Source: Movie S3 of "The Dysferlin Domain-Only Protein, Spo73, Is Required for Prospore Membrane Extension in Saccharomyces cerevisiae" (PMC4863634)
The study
The authors study genes that act when Saccharomyces cerevisiae makes spores. During meiosis II, a diploid cell forms new double membranes in its cytoplasm, called prospore membranes, normally four per cell, which become the plasma membranes of the spores. The authors follow these membranes by live fluorescence microscopy in wild-type and deletion strains.

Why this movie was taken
It is one of a set of three matching movies of wild-type and two mutant strains, all in the fast-sporulating SK1 background. This one shows a diploid spo71∆ mutant (strain TC581); SPO71 encodes a protein with two pleckstrin homology domains. The cell expresses GFP-Spo20(51-91), a lipid-binding domain used as a prospore membrane marker, shown in greyscale (brighter means more GFP). Single panel. Cells were sporulated for 6.5 h before imaging at 28°C. Each frame is a projection of a 12-image z-stack, 2 min apart; the printed clock gives minutes from the start of observation (0 to 110). No scale bar in the movie.

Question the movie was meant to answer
How do the number, size and shape of the prospore membranes change over time in a cell lacking Spo71?

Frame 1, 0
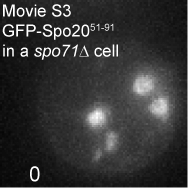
This diploid yeast cell is in meiosis II and has begun building the membranes that will become spore plasma membranes. From other work, secretory vesicles dock on the modified cytoplasmic face of each of the four spindle pole bodies and fuse into a flattened double-membrane sac. The sac extends around the adjacent nuclear lobe, guided by a protein coat at its leading edge, then rounds up and closes, capturing a haploid nucleus and some cytoplasm. GFP-Spo20(51-91) binds acidic lipids, notably phosphatidic acid, so it reports where this membrane is. Spo71 is thought to help recruit the lipid-transfer protein Vps13 to the prospore membrane, so its loss tests whether membranes can still start, expand and take shape.

Initiation clearly does not require Spo71: the cell already holds four main marked membranes, small compared with the faintly outlined cell and set in two pairs, as expected if each pair sits at the poles of one meiosis II spindle. Three are compact and rounded, probably small caps or cups seen from various angles, while the fourth is dimmer and elongated. A faint streak beside it may be a fifth structure, such as a fragment or extra membrane, or part of the fourth; the projection cannot separate these.

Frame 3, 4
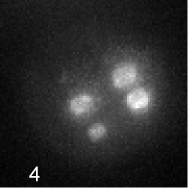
At least three of the four prospore membranes are still growing without Spo71: over these 4 min the larger ones broaden by roughly 10 to 35%, so vesicle delivery and fusion probably continue. The membrane that was brightest at the start is now wider but dimmer, while its summed signal rises by very roughly a third. That is what spreading the lipid over more area while adding more would give, so bleaching is not needed to explain the dimming, although tilting could contribute. Growth is uneven, and the fourth membrane stays smallest and dimmest and barely enlarges, perhaps because it started later or receives fewer vesicles.

That fourth membrane has gone from elongated to round within 2 min, and the streak beside it is no longer resolved. The streak is therefore unlikely to have been a stable fifth prospore membrane; it may have joined its neighbour, or the two may have been one cup seen edge-on that then turned. A faint speck beyond the other membrane of that pair appears at 2 min and has nearly faded by 4, possibly a small membrane fragment or vesicle cluster.

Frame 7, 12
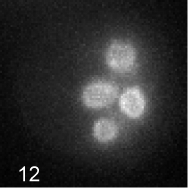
All four prospore membranes keep expanding without Spo71, and the cell still holds just four. Their widths grow by roughly 20 to 50%, most in the membrane that was brightest at the start, which is now dimmer and oval. A different membrane, the inner one of the other pair, is now the brightest and is becoming slightly elongated. The fourth, smallest membrane grows in step with the others, staying about four-fifths as wide, so it was probably late rather than stalled. The now-brightest membrane shows a stronger rim around a dimmer centre at 10 min, as expected of a hollow cup or sac, though the projection cannot show whether it is closed.

The faint speck noted earlier did not simply fade: at 6 min it touches the now oval membrane and afterward is no longer separate, so it may have fused, adding lipid. A faint tail on the now-brightest membrane also disappears.

One original pair moves apart while a member of each pair comes together near the cell centre. Anaphase II spindle elongation could separate partners, but cell rotation or crowding could also contribute, and no spindle is marked.

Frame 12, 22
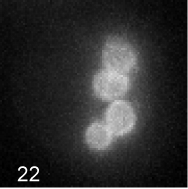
The cell is still enlarging its four prospore membranes without Spo71, but more slowly: over these 10 min most gain only roughly 5 to 20% in width, and the formerly oval one mainly rounds up. The membrane that was brightest at 12 min (the once-brightest from here on) dims as it enlarges, and it and the smallest show clearer rims, as expected of marker on the surface of hollow sacs, though bleaching may add to the dimming. From other work, wild-type membranes elongate around the nucleus before rounding at closure; here none becomes strongly elongated, but closure cannot be judged.

The oval membrane overlaps its outer neighbour from 18 min, and the once-brightest overlaps the smallest by 22. All four outlines persist, so this is probably stacking in the projection rather than fusion. The likely original partners are now farther apart, consistent with anaphase II, but the abrupt rearrangement after 20 min suggests rotation or crowding too. A faint speck at 16 to 18 min, perhaps a vesicle cluster, does not last.

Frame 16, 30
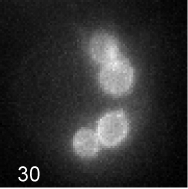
Membrane expansion has nearly stopped in this spo71∆ cell: the four prospore membranes persist, but over these 8 min three of them change little in width, and the outermost of the upper doublet looks narrower. Loss of membrane is not needed to explain that, since a sac that is not quite spherical would look narrower as it turns, and this one swings around its neighbour. The plateau could be the normal end of expansion at meiotic exit or an early limit on lipid supply. From other work, spo71 mutants make undersized prospore membranes without closing them prematurely [PMC4659569, PMC10890087], which would fit the second, but this cell alone cannot decide it.

The once-brightest membrane keeps a clear rim and by 28 min has a small bright corner facing the other doublet, still there at 30. This may be a fold or the lip of an unclosed mouth. The two doublets have separated, probably by further movement in the cytoplasm. A bright patch forms in the upper doublet at 28, where two membranes overlap. Overlap alone is a weak explanation: at 22 to 24 min stacked membranes looked only about a fifth brighter than one, whereas the patch is about 40% brighter than its large neighbour and by 30 extends along the outermost sac. That sac may be gathering marker on this side, or its wall may be turning edge-on.

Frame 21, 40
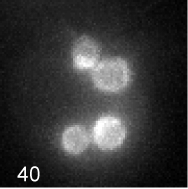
This spo71∆ cell keeps its four prospore membranes but barely enlarges them, so the plateau has now lasted nearly 20 min; what changes is their shape and marker distribution. The once-brightest membrane stays oval until about 36 min, then looks nearly round by 38 to 40 and gains a bright crescent on the side toward its small neighbour. Its long axis shortens by about a tenth while its short axis widens by about as much, leaving its outlined area unchanged. An elongated sac turning end-on should mainly shorten, so real rounding is the likelier reading, although the crescent's glare or an irregular sac could mislead. Wild-type membranes round abruptly at closure, so this could be closure, but no closure marker is present.

The bright patch in the upper doublet is now clearly part of the outer membrane: by 38 to 40 it lies within that sac, away from the contact with its neighbour. That membrane probably has a fold, a thickened lip or clustered vesicles there, although a tilted sac wall could contribute. The rest of it shows a dim, rimmed outline, consistent with a hollow sac. Both doublets loosen, supporting separate membranes rather than fusion.

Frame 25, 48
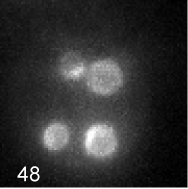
This spo71∆ cell has stopped enlarging its prospore membranes: the four sacs remain separate, none clearly widens over these 8 min, and the plateau now approaches half an hour. That is more than a brief pause in vesicle delivery, but it still fits either normal completion or an early lipid limit. The smallest sac holds its width until 46 min and then looks about a tenth narrower at 48, as it moves away from its neighbour, by turning or by a slight contraction.

The once-brightest membrane stays round, so its rounding was probably a lasting shape change rather than a passing tilt. This is compatible with closure but does not prove it. Its crescent sharpens along one side and persists as its small neighbour moves away, so the marker enrichment belongs to this sac, not to contact or overlap. A fold, thickened lip or local phosphatidic acid enrichment could produce it.

The outermost membrane keeps its bright patch but the rest of it fades and looks smaller. It may be losing marked lipid, but tilt, bleaching or movement out of focus could do the same. Its large neighbour goes from oval to nearly round, by relaxation or turning.

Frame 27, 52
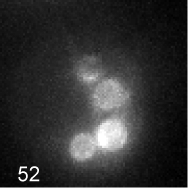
This spo71∆ cell keeps its four prospore membranes without enlarging them, but rearranges them within 4 min from two separated doublets into a curved chain. Such movement says nothing about closure, because the still-growing membranes of this cell changed partners in the same way at 12 to 22 min. The two doublets turn in opposite directions, so in-plane rotation of the whole cell cannot explain it; the sacs move in the cytoplasm, or the cell tilts out of the imaging plane.

The crescent on the once-brightest membrane swings with its doublet and again faces the small neighbour, as expected of a fixed feature such as a fold or thickened lip. That sac also brightens overall by roughly a third while its neighbour hardly does, so it may have gained marker or acidic lipid, although a change in tilt or focus is as likely. The outermost membrane's patch becomes a thin band at its edge, but its outline persists, giving little support to continued lipid loss. The largest membrane gains a slight corner on its outer side by 52, perhaps from compression or turning.

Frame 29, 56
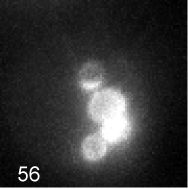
This spo71∆ cell draws its prospore membranes into a tighter chain, and the largest sac now overlaps the once-brightest one by 56. Marker becomes so bright across their contact that the boundary is lost, but the notched outline still fits two sacs, so stacking in the projection is more likely than fusion. Overlap does not explain everything: the once-brightest sac is already brighter at 54, before the stacking, and earlier overlaps in this cell added only about a fifth. By 56 the largest has brightened throughout, most along its outer side. More marker or acidic lipid could do this. The brightening between 54 and 56 is uneven, strong in the outermost and largest sacs but only slight in the smallest, so a tilt that brings that end of the chain into focus probably contributes.

The outermost membrane blurs at 54, then returns with a clear rim and a sharper band, which argues against steady lipid loss and suggests a lasting fold or thickened lip. The largest looks roughly a tenth wider, but glare and overlap could account for that; the smallest does not widen, so renewed growth is not established.

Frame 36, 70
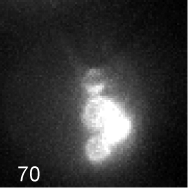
This spo71∆ cell packs its four prospore membranes closer together without clearly enlarging them. The largest sac moves toward the inner side of the chain and lies further over the once-brightest one, while the outermost sac follows, slightly shortening the chain. Crowding or continued turning of the sacs could do this; nothing here shows an active pulling force.

The two overlapping sacs now make a wedge with a blunt outer corner. At 66 min sacs and background all dim by the same quarter and recover by 68, with edges still sharp, so the light level fell for one time point; neither marker nor focus changed. In that unsaturated view, the large sac's rounded side and the wedge remain recognisable, supporting overlap, though fusion cannot be excluded. The wedge is about half again as bright as the smallest sac, whereas at 48 min the once-brightest sac's body matched it, so this part of the chain has probably gained marker beyond what overlap adds. Marker is strongest along the edge facing the smallest sac, so the crescent has probably persisted beneath the glare.

The outermost sac looks roughly a tenth narrower from about 66 and less crisp, but keeps its bright band. Slow membrane loss is possible again, as are tilt and squeezing; the smallest sac nearly keeps its size, so marked shrinkage is not general.

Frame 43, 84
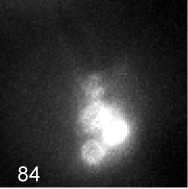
This spo71∆ cell still holds four prospore membranes without enlarging them, so the plateau has passed 50 min. A pause before renewed growth is now unlikely, though a low lipid limit and normal completion both remain possible.

The outermost sac changes most: its bright band is strong until about 74 min, then fades gradually to a weak, patchy signal by 84, while the smallest sac keeps its size and much of its brightness. General bleaching therefore cannot explain it all. The fold or thickened lip I suggested may be flattening, or the sac may be losing membrane or acidic lipid, though tilt or drift out of focus could also contribute.

The wedge shows a notch at 76 min, and by 84 its upper outer part has dimmed, leaving the once-brightest sac as a rounded body beside the largest one. This favours two overlapping sacs over fusion. The smallest sac stands a little clearer of the once-brightest one, round and evenly marked, so it also remains a separate membrane.

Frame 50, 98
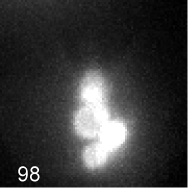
This spo71∆ cell still has all four prospore membranes, and their apparent loss of marker reverses too fast to be lipid turnover. The outermost and largest sacs stay faint and blurred until 92 min, then within 2 min regain strong signal and crisp outlines, while the smallest changes far less. The two sacs probably moved back into the imaged depth as the cell or its contents tilted. My suggestion that the outermost sac was losing membrane or flattening its fold now looks unlikely: its bright band is back, on the side toward its large neighbour.

The largest sac returns large and round, then dims somewhat by 98 min, so its brightening is no evidence of renewed growth; the plateau is now near 70 min. As the wedge opens from 86 min, a compact bright patch remains on this sac's edge, apart from the once-brightest sac by 92. Part of the wedge was therefore probably local marker enrichment, perhaps a fold, rather than overlap alone. A clear notch now separates these two sacs, further weakening fusion.

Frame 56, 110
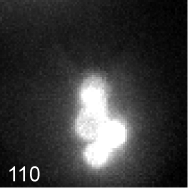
This spo71∆ cell ends the movie with the same four prospore membranes and no sign of renewed growth: after expanding for roughly the first 30 min, they have held a plateau for about 80. The chain packs slightly tighter as the outermost sac settles against its large neighbour. The large sac's exposed face shrinks as marker spreads over its upper side, so overlap explains this better than membrane loss. The bright patch on its edge now merges with the outermost sac's band, leaving its owner uncertain.

After a brief dip at 102 min, the outermost and smallest sacs brighten through 110, the smallest nearly evenly, without widening. Marker or acidic lipid may be accumulating, but a tilt into focus could do the same.

Spo71 is thus dispensable here for starting four membranes and keeping them separate. The early plateau and compact, rounded shapes fit poor lipid supply, perhaps through Vps13, but only the matching wild type can show whether these sacs are undersized; closure remains untested.

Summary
In meiosis II, yeast cells build prospore membranes by fusing secretory vesicles, normally one membrane at each spindle pole body. The membranes expand around the nuclear lobes and close. GFP-Spo20(51-91) reports acidic lipid on them. This spo71∆ cell already had four small main membranes at 0 min, in two pairs, plus a faint streak that was not seen as a separate structure afterwards. All four widened quickly until about 12 min, more slowly to 22, and little after about 30, by then forming rimmed, probably hollow sacs. One oval sac became round between 36 and 40 min at constant outlined area. At least three were clearly round by 48 min, and two carried local marker enrichment, one as a patch and one as a crescent. Between 50 and 56 min the doublets rearranged into a chain, which tightened by 70. A uniform dimming at 66 min was a drop in light level; the slower fading and sudden recovery at 92 to 94 min was too fast for lipid turnover and probably reflected tilt or focus. The four membranes persisted to 110 min, although saturated signal and overlap hid some boundaries.

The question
The movie answers this partly. Number is the clearest: four main membranes at 0, 22 and 48 min, with no lasting fifth. Frames 70 and 110 fit four, but overlap means fusion there cannot be strictly excluded. Size rose to roughly 1.5 to 2 times the starting width by 22 to 30 min, then plateaued; the smallest sac narrowed by about a tenth at 48 min, and late widths of the brightest sacs are unreliable because of glare. Shape went from compact caps or cups to oval or round sacs, round by 48 min, without marked elongation (at most about 1.4 times longer than wide). In the matching wild-type movie, the membranes become tubes roughly twice as long as wide, are still long at 78 min, and are round by 88. This cell therefore lacks the long growth phase and stops expanding earlier, in line with the undersized membranes reported for spo71∆ [PMC4659569]. The matching spo73∆ cell also keeps small, rounded sacs. These are single cells without scale bars or a closure marker, so absolute size and closure remain open.

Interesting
First, two sacs, one in each doublet, carry a marker-rich patch or crescent at 48 min. These could be folds, lips of unclosed mouths or acidic lipid domains. I am confident of the enrichment, not its cause. Electron tomography, with a leading-edge marker such as Don1, would help.

Second, signal becomes much stronger by 70 and 110 min although growth has stopped. Overlap is not enough: the once-brightest sac rises steadily from 48 to 54 min before it is covered, and stacked membranes earlier added only about a fifth. Acidic lipid or newly made GFP probe may accumulate on a fixed membrane area. The spo73∆ movie shows similar late brightening, while wild-type membranes, which keep growing, do not. My confidence is moderate, since tilt contributes and each movie is one cell. Calibrated whole-volume intensity, a lipid-independent membrane marker and a mutated probe that cannot bind lipid would test this.

Third, the sacs stay unequal: at 48 min the largest is roughly a third wider than the smallest, which started dimmest. Late initiation or uneven vesicle supply could explain it. I am moderately sure of the difference, less of its cause. Tracking many cells with spindle pole body and nuclear markers, in wild type and mutant, would test this.

